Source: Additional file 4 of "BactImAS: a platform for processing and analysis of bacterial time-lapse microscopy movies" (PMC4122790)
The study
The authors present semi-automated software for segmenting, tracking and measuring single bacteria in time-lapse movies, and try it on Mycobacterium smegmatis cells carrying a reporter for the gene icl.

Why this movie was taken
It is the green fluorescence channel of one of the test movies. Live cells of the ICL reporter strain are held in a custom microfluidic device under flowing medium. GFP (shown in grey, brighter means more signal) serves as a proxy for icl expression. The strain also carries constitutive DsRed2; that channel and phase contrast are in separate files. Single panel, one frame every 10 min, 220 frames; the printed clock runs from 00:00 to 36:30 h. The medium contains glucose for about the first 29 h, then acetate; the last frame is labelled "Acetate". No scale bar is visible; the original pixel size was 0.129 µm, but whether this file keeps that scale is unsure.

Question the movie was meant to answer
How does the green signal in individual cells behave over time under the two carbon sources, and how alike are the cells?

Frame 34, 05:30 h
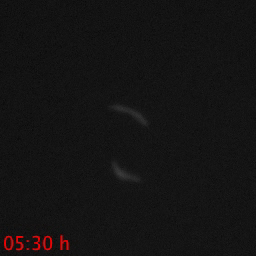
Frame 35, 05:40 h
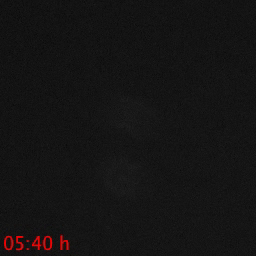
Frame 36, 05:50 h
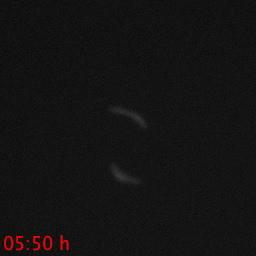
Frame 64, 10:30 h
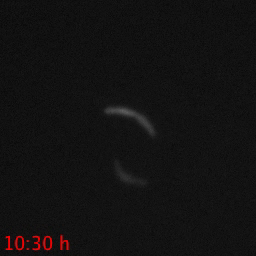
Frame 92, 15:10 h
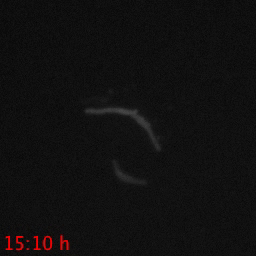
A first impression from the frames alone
A transient icl reporter pulse on glucose during the exit from lag, in the founder that went on to multiply. Seen: from about 07:00 to 10:30 the upper rod more than doubles its GFP level while the lower rod in the same field stays dim. The upper lineage then grows faster and its GFP fades, with total signal roughly constant, as dilution predicts. Known: glucose normally gives little need for the glyoxylate shunt. Inference: the pulse could mark a metabolic restart that uses stored lipid or other two-carbon units, or it could be promoter noise. The lower cell also elongated without a pulse, and there are only two founders, so the link to successful outgrowth is a hypothesis.

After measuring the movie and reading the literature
Brief icl reporter burst before first division
While still on glucose, one of two starting bacteria switched on a fluorescent reporter for an acetate-use gene for about three and a half hours around its first marked division, but the other starting cell is a poor comparison because it soon stopped growing and never responded to acetate either.

The tests that would establish cause (many founders, a control promoter, a lipid-mobilisation mutant) cannot be run on these files. What follows is one pulse, in one of two founders.

That pulse is real. In the upper rod, integrated GFP is nearly flat for the first hours on glucose, climbs steeply between 6.8 and 10.2 h, then levels. Total signal rises 3.2-fold and signal per length 2.4-fold. Afterwards length grows about 10% per hour while total GFP grows about 1%, so the fading is mostly dilution. Low-level synthesis returns later on glucose. Saturation, repeated frames and focus do not explain it, and constitutive DsRed2 has no matching pulse.

Cut at the later division site, the right half starts at 6.4 h and the left at 7.05 h, with non-overlapping intervals; both stop near 10.1 h, and the left makes about twice as much. The authors mark division at 9:40. A shared trigger fits the common stop; a single burst in a still undivided rod is not excluded.

The biological gloss needs trimming. The pulse is not the first exit from lag: the rod had elongated since about 3.2 h. It lies between slow and full-rate growth, though the acceleration falls at 8.0 or 9.4 h depending on the fit. The contrast with the lower rod is weak. From 3 to 6 h that rod elongates as fast as the upper. It then nearly stops near 9 h, accumulates DsRed2, and shows no clear GFP induction in acetate. Its missing pulse cannot link pulsing to outgrowth.

DsRed2 turns from decline to rise at about 8 h in both founders, so something changes across the field, but over an hour after GFP onset. The 5:40 frame is defocused with a stage jump, about an hour before the pulse; a jump also accompanies the acetate switch. A brief flow or oxygen disturbance remains a serious rival, although the larger jump at 22:50 had no comparable rise.

Figure 5A of the source paper already shows the founder and left daughter turning blue around the first division, without comment; Figure 5B begins at 20 h. Elsewhere, shunt flux is negligible in steady glucose culture, ICL is needed at slow growth on glycerol, and icl1 rises in low oxygen. A transition-linked burst is therefore of a known kind. I found no single-cell description of it, and stored-lipid use is untested.

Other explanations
(1) Field-wide disturbance (flow, oxygen, medium) at about 5:40 (about 25%). For: frame 35 is wholly defocused with a 6.6 px jump; a 4.4 px jump accompanies the acetate switch at 29:00 and GFP takes off 0.4 h later; the pulse starts 0.7-1.1 h after 5:40; DsRed2 turns up in 2 of 2 founders. Against: frame 36 is normal again; the larger 12 px jump at 22:50 has no comparable lineage-wide rise, so of 2 jumps without a stated medium change only 1 was followed by a pulse. icl1 rises in microaerobic M. tuberculosis, but a stall here is undocumented. (2) Stochastic promoter burst (about 18%). For: n = 1, halves differ in onset and amplitude. Against: both halves take part and stop together, though one burst in an undivided rod would also do this. (3) General protein-synthesis burst (about 5%). Against: DsRed2 rises later, steadily, and in both founders. (4) Focus, bleaching, scaling or overlap (about 2%). Against: integrated totals, flat neighbour, DsRed2 channel.

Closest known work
Nearest: PMC4122790 itself (opened), which plots this pulse in Fig 5A without comment; left as new are the timing, the sister onsets, the DsRed2 comparison and the non-responding neighbour. PMC3141028 (opened at passages): ICL needed at slow growth on glycerol; same gene used outside fat metabolism, but bulk chemostat, BCG/Mtb. PMC4999502 (opened at passages): negligible glyoxylate-shunt flux in glucose-grown mycobacteria; steady-state bulk flux, not lag-phase expression. PMC4874671 (opened at passages): icl1 induced 39-fold in microaerobic Mtb; bulk. PMC7886694 (opened at passages): GlnR represses and PrpR activates icl in M. smegmatis; possible regulators, no restart time course in the passages read. PMC7031267 (abstract only): stochastic pulsing in B. subtilis; different gene and organism.

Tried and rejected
Cannot be run here: many founders aligned to growth onset, control promoter, lipid-mobilisation mutant, early hours of the two unreleased movies. Run: focus and shift scan, only frame 35 lost; DsRed2 pulse test, no pulse but a shared upturn at about 8 h; stage jump then GFP rise, fails at 22:50 for the lineage total; sister synchrony, stops coincide but starts differ; lower-cell acetate response, none clear. Against a complete shut-off: after near zero at 12 h, specific GFP production is about 0.7-3 AU/px/h at 14-28 h, and GFP/DsRed2 stays at 0.31-0.37 from 20 h, above the 0.20 at start. The brighter upper-right arm at about 23-26 h that later responds weakly to acetate was seen by eye only. Thresholded-area means were replaced by local-background totals; lineage totals in checks have a noisier early baseline because the mask changes, and give onset at 6.3-6.4 h rather than 6.8 h. Seven searches found no direct precedent for icl in restart.

